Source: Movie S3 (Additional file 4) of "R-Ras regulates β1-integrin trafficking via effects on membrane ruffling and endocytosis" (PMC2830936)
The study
The authors ask how the small GTPase R-Ras relates to the plasma membrane, vesicle traffic and β1-integrin, using GFP-tagged R-Ras variants and siRNA in cultured cells.

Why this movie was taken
It belongs to a set comparing wild-type, constitutively active (38V) and dominant negative (41A, favours the GDP-bound state) R-Ras. Cos-7 cells were transfected for about 24 h and filmed live by epifluorescence. Green is GFP fused to R-Ras, here probably the 41A form, so brightness reports where that protein is. Single panel, no printed clock or scale bar. Images were taken every 2 min for 20 min; about 10 distinct frames are present, some repeated. Scale not known.

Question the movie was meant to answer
Where in the cell is this form of R-Ras found, and do its distribution and the cell edge change over time?

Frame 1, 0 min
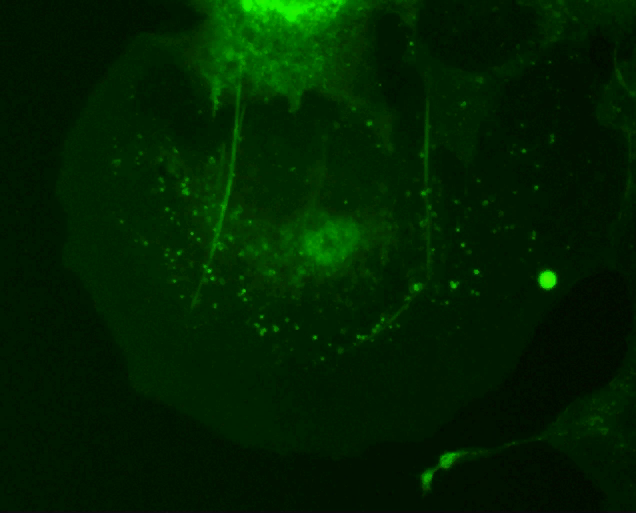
R-Ras is a small GTPase that switches between GDP- and GTP-bound states and is held on membranes by lipid groups at its C-terminus. In other work, its active form promotes integrin-based adhesion and spreading, and it moves between the plasma membrane and internal vesicles. The 41A form, probably the one expressed here, favours GDP and is thought to block endogenous R-Ras by tying up its exchange factors. The movie therefore asks which membranes still carry the protein when it is mostly inactive, and whether the cell edge still moves.

At the start, the central Cos-7 cell is broadly spread, with a smooth, rounded margin. Its GFP-R-Ras sits largely on internal membranes: a diffuse cluster, probably Golgi or recycling endosomes beside the dark area likely to be the nucleus, and many separate puncta, probably endosomes, around the cell centre. The thin outer lamella is only faintly labelled, without a bright ruffling rim, although a flat membrane sheet naturally looks dim in epifluorescence. The long straight lines could be membrane folds or thin processes from neighbours. A much brighter neighbour with pointed projections overlaps or abuts the cell, showing that expression varies widely. One frame cannot show whether vesicles or edges are moving.

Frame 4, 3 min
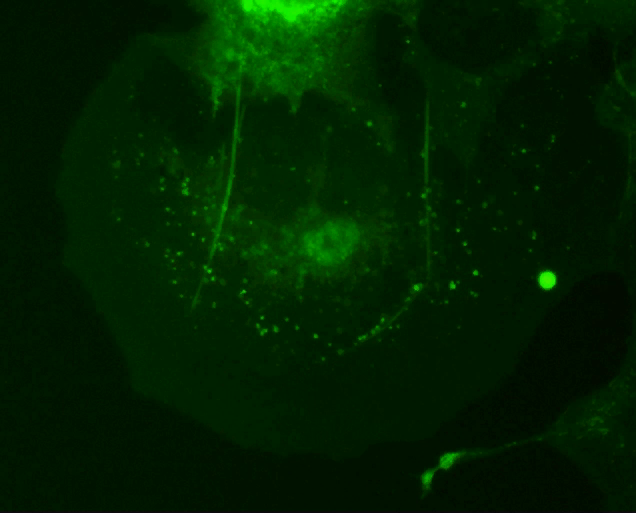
Most of the R-Ras-carrying vesicles hold their places over this interval. The same small groups of puncta can be recognised on both sides of the cell centre, with only slight shifts, and a few faint ones appear, fade or move. These are probably endosomes that are tethered or jittering locally rather than travelling far along microtubules. Frames minutes apart could still miss fast carriers that come and go between them.

The juxtanuclear compartment changes more. Its texture rearranges around a darker centre, and a short, faint extension becomes clearer on the side facing away from the presumed nucleus. This fits remodelling of Golgi or recycling-endosome membranes, although a small focus change could contribute.

The central cell's margin stays smooth and almost stationary, with no R-Ras-rich ruffle forming. The straight lines also keep their course, so they are more likely stable folds or processes than active ruffles. Without a control cell here, this quiet edge cannot be attributed to the 41A mutation.

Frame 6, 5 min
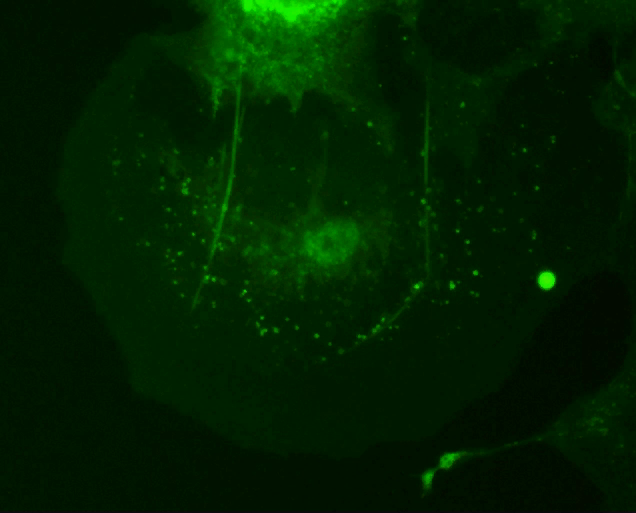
The R-Ras-bearing membranes keep the same overall arrangement, so the system looks close to steady state on this timescale. The juxtanuclear compartment keeps its ring-like form around a darker centre. This is what Golgi or pericentriolar recycling endosomes would look like if they were gathered around the centrosome, though no marker here confirms that.

The clearest change is a small vesicle moving over the dark, presumably nuclear, area. It has shifted about two vesicle widths, from beside the upper end of a faint strand onto that end. The strand runs from there to the juxtanuclear compartment and is slightly more distinct than at 3 min. The vesicle could be a carrier at the tip of a membrane tubule, or an independent vesicle that happens to cross a fold over the nucleus; two positions cannot decide between them.

Most endosome-like puncta stay in their groups, including those lined up along the curved line, with only local rearrangements. This strengthens the case for tethered or confined vesicles. The cell margin again neither advances nor retracts noticeably, and no R-Ras-rich ruffle appears.

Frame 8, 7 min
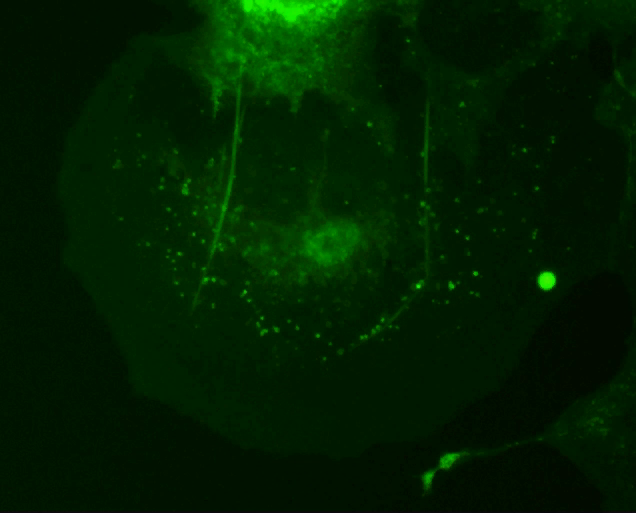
R-Ras stays on the same two sets of internal membranes, with little net redistribution over these two minutes. The endosome-like puncta on the outer side of the juxtanuclear compartment can be matched almost one for one, and those along the curved line keep their order and spacing. Vesicles driven steadily along microtubules would have moved many micrometres in this time, so most of this pool is probably anchored or confined. Exchange of R-Ras molecules between membranes could continue unseen, because vesicle position does not report protein turnover.

The juxtanuclear compartment keeps its ring-like core, while the fainter membranes beside it rearrange slightly, which fits local remodelling or a small focus change.

The strand over the presumed nucleus persists, and the vesicle at its upper end has paused there, shifting by less than its own width. It does not travel down the strand toward the compartment, so nothing shows the strand carrying it inward; a pause in stop-start motion or a temporary tether would both fit. The cell margin remains nearly stationary and without an R-Ras-rich ruffle.

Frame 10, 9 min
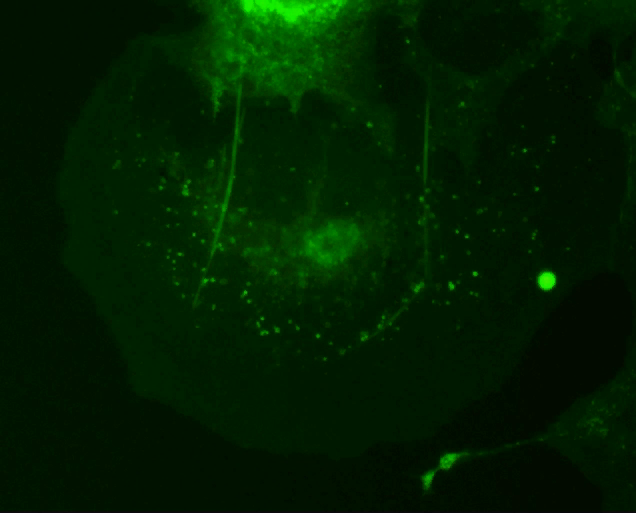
R-Ras remains on the same juxtanuclear and vesicular membranes, but several vesicles now move. Along the curved line, one of the separate puncta disappears from its place as the neighbouring group becomes larger and more compact. An endosome has probably moved a short way to join the others, though clustering cannot be told from fusion here. The bright spot at the line's upper end now looks like several dimmer ones, fitting a small cluster loosening. Beside the right-hand straight line, a vesicle that had held its place is replaced by a similar one about four vesicle widths along, probably the same vesicle after a short run. Most other puncta keep their positions, so the mobile vesicles are a minority.

The vesicle that had paused at the upper end of the strand over the presumed nucleus has left it, and a similar one lies two to three vesicle widths away, toward the nucleus's upper edge. The strand itself remains, with its base as bright as before. The vesicle is therefore probably independent of it, and the strand has neither retracted nor broken up.

The juxtanuclear ring persists while the fainter membranes beside it rearrange slightly. The cell margin stays essentially still, without R-Ras-rich ruffles, so internal traffic continues without visible edge advance.

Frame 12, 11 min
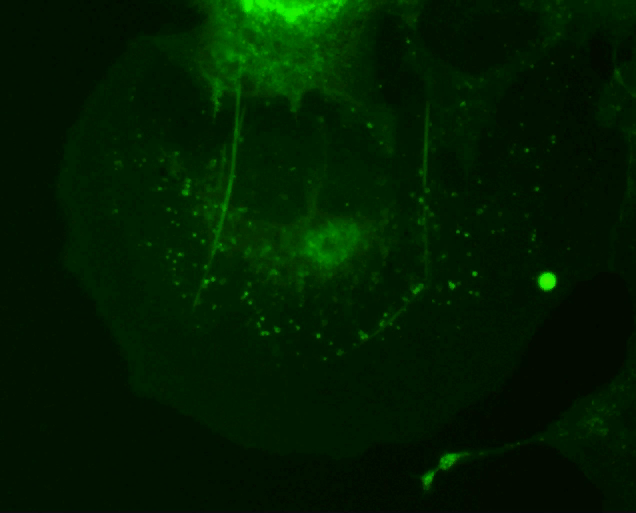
R-Ras stays on the same internal membranes, with most remodelling limited to short distances. The fainter R-Ras-bearing membranes on one flank of the juxtanuclear ring rearrange: an elongated streak gives way to more separate patches. This fits tubules or cisternae of the Golgi or recycling endosomes breaking up or reorienting, though a small focus change could also do it. The ring keeps its dark centre.

Among the endosome-like puncta near the left-hand straight line, one of a close pair dims and a few others shift by about their own width, while most stay put. That again favours confined vesicles. The compact group on the curved line also persists, so vesicles that gathered there have remained together, whether clustered or fused.

The single vesicle over the presumed nucleus is an exception. It now lies about four vesicle widths from its 9 min position, beyond the upper end of the strand. It has therefore reversed direction, which fits stop-start or bidirectional motor transport, although two-minute sampling hides the path. The strand stays in place without it, so a persistent fold or tubule is likely. The cell margin is essentially still, with no R-Ras-rich ruffle.

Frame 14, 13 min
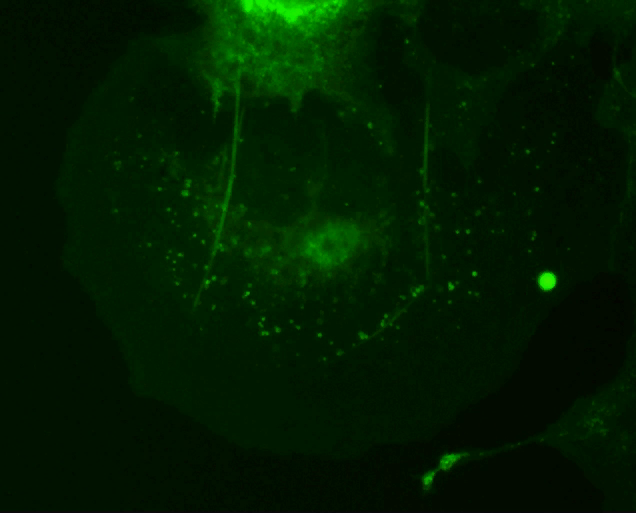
R-Ras stays on the juxtanuclear compartment and endosome-like vesicles, and most of these again rearrange only locally. At the upper end of the curved line, the group that began to loosen at 9 min now resolves into a short row of adjacent puncta. That fits tethered endosomes separating from one another and suggests this group was clustered rather than fused, although it says nothing about the other group lower on the line.

The mobile vesicle over the presumed nucleus makes its longest move so far. Its spot beyond the strand is gone, and a similar one appears about five to six vesicle widths away along the nucleus's upper edge, close to an otherwise stationary row. Only one isolated vesicle is seen in this region in each image, so it is probably the same one, and a short microtubule-driven run would explain the distance. The images are still too far apart to prove it.

Over the presumed nucleus, the strand is fainter close to the compartment but brighter further along, while its thin upper part and a small spot beside it keep their positions. Membrane or focus may be shifting along a persistent fold or tubule. The ring persists, and the cell margin neither advances nor forms R-Ras-rich ruffles.

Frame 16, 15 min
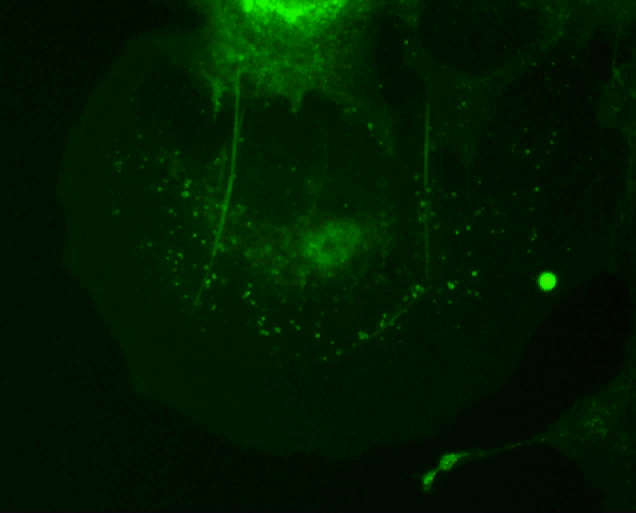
R-Ras stays on the same juxtanuclear and endosome-like membranes, and its vesicles again make only short moves. Along the upper edge of the presumed nucleus, the mobile vesicle now sits about two vesicle widths closer to a stationary neighbour, so the two form a close pair. This fits a slow or stop-start vesicle becoming tethered, and the longer run seen at 13 min has largely ended. Beside the right-hand straight line, one punctum steps off the line and others rearrange by about their own width, which favours loose confinement over sustained transport. At the upper end of the curved line, the loosening group has opened into two clearly separate parts.

The strand over the presumed nucleus is weaker still next to the compartment but slightly brighter midway along, and its upper part and neighbouring small spot stay put. The brighter part thus lies further from the compartment than at 9 and 11 min. That fits membrane shifting along a lasting fold or tubule better than retraction, though a tilt in focus could look similar. The juxtanuclear ring persists, and the cell margin shows no clear advance, retraction or R-Ras-rich ruffle.

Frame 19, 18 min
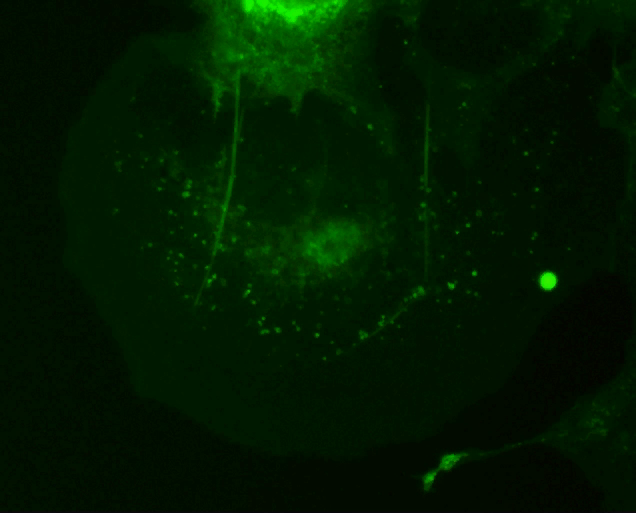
R-Ras-bearing vesicles keep moving over short distances, and two of the moves seen earlier now resolve. Along the upper edge of the presumed nucleus, the close pair from 15 min has become one elongated spot at the stationary vesicle's position, as if the mobile vesicle closed the last gap. It may have docked, overlapped or fused. Beside the right-hand line, two puncta shift by about one to two vesicle widths and now lie against it, as if vesicles can leave and regain whatever holds them there. At the curved line's upper end, the puncta change their arrangement but remain separate, so that group has not closed up again. Repeated small moves without dispersal fit loosely tethered endosomes better than sustained transport.

The strand over the presumed nucleus keeps its course, with its small neighbouring spot in place and its brighter part still midway along. This argues further against retraction and favours a persistent fold or tubule. The juxtanuclear ring keeps its dark centre, with only small changes in contrast. The cell margin shows no clear advance, retraction or R-Ras-rich ruffle.

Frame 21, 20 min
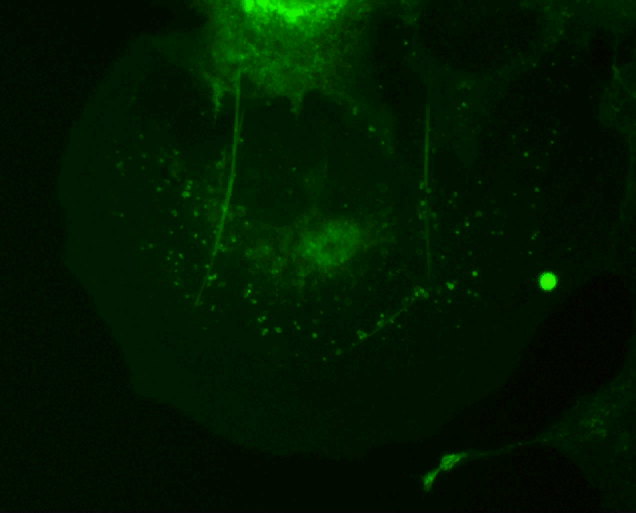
R-Ras ends the movie on the same membranes where it began, still with mostly local rearrangement. The juxtanuclear compartment keeps its ring and dark centre. The strand over the presumed nucleus is fainter in its thin upper part but keeps a broad, tapering lower half, so it remains a fold or tubule of uncertain identity.

The vesicle group at the curved line's upper end is now a loose set of at least three puncta, spread further than the single bright spot of the first minutes. Such separation favours clustering over fusion there. Along the nucleus's upper edge, the elongated spot left when the mobile vesicle reached its neighbour persists in a slightly changed shape, and no separate punctum reappears, which leaves docking or fusion possible. Beside the right-hand line, the two vesicles that lay against it have come together as one elongated spot, again by docking, overlap or fusion.

The margin remains nearly still, without R-Ras-rich ruffles. By the end of the movie this form thus marks a stable endosome-like pool in which most vesicles are confined and a few make short runs; this cell alone leaves the mutation's contribution open.

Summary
R-Ras is a lipid-anchored GTPase, so GFP-R-Ras brightness shows which membranes carry it, not how much is active. In the central Cos-7 cell it occupied a juxtanuclear compartment, probably Golgi or recycling endosomes, and many endosome-like vesicles, with faint signal across the lamella (0 min). This arrangement lasted to the end while most vesicles shifted by less than their own width between images. A minority travelled. One vesicle over the presumed nucleus met a faint strand and paused there at 5 and 7 min, left by 9 min, reversed by 11 min, ran five to six vesicle widths by 13 min, and had docked, overlapped or fused with a neighbour by 18 min, assuming it is the same vesicle throughout. Another made a short run beside the right-hand line by 9 min. Vesicles gathered into one group along the curved line by 9 min and stayed together; at that line's upper end, a bright group loosened from 9 min and never closed up again. The strand persisted throughout, its brighter part lying further from the compartment from 15 min. The juxtanuclear ring persisted, and the margin barely moved.

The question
The movie answers where the protein is, but not why. This form of R-Ras is most evident on juxtanuclear membranes and scattered vesicles, in the same overall pattern at 0, 5, 11, 15 and 20 min. Both pools dim by a similar fraction, just under a fifth, as bleaching would cause, so there is no sign of net transfer between them. The cell edge moves by no more than about 1% of the cell's width where it could be followed, and no R-Ras-rich ruffle appears. Two companion GFP-R-Ras cells, filmed at the same interval, look different: bright folds form and shift along their margins, and their vesicles rearrange more between images. The quiet edge and still vesicles here are therefore a real difference between cells. They fit a less active form, but each condition is one cell, expression differs and the construct is unconfirmed, so 41A cannot be named as the cause. The faint lamella may contain plasma-membrane or cytosolic protein, which epifluorescence cannot separate, and two-minute sampling could miss fast carriers or brief ruffles.

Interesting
1. Resolved R-Ras vesicles stay in the inner cell, leaving a broad outer lamella almost free of them at every time, whereas both companion cells carry vesicles close to the edge. Dense actin, a lack of suitable microtubule tracks, or little uptake at a margin without ruffles might explain this. I am confident of the pattern, not the cause; label actin and microtubules, disrupt each separately, and compare confirmed variants at matched expression.

2. Vesicles are roughly twice as dense near the straight and curved lines as further away, and the lines hold their courses throughout. The lines could be membrane folds or neighbours' processes that confine or guide vesicles, or they may simply cross the vesicle-rich zone. Confidence is low to moderate. A membrane dye with confocal z-stacks would show what they are; fast tracking would test confinement.

3. The juxtanuclear compartment keeps a dark centre in every image, about a quarter to a third dimmer than the membranes around it. Membranes may surround the centrosome, or the centre may be a gap between Golgi stacks. The ring is fairly certain, its identity is not; co-image pericentrin, GM130 and Rab11, and depolymerise microtubules.

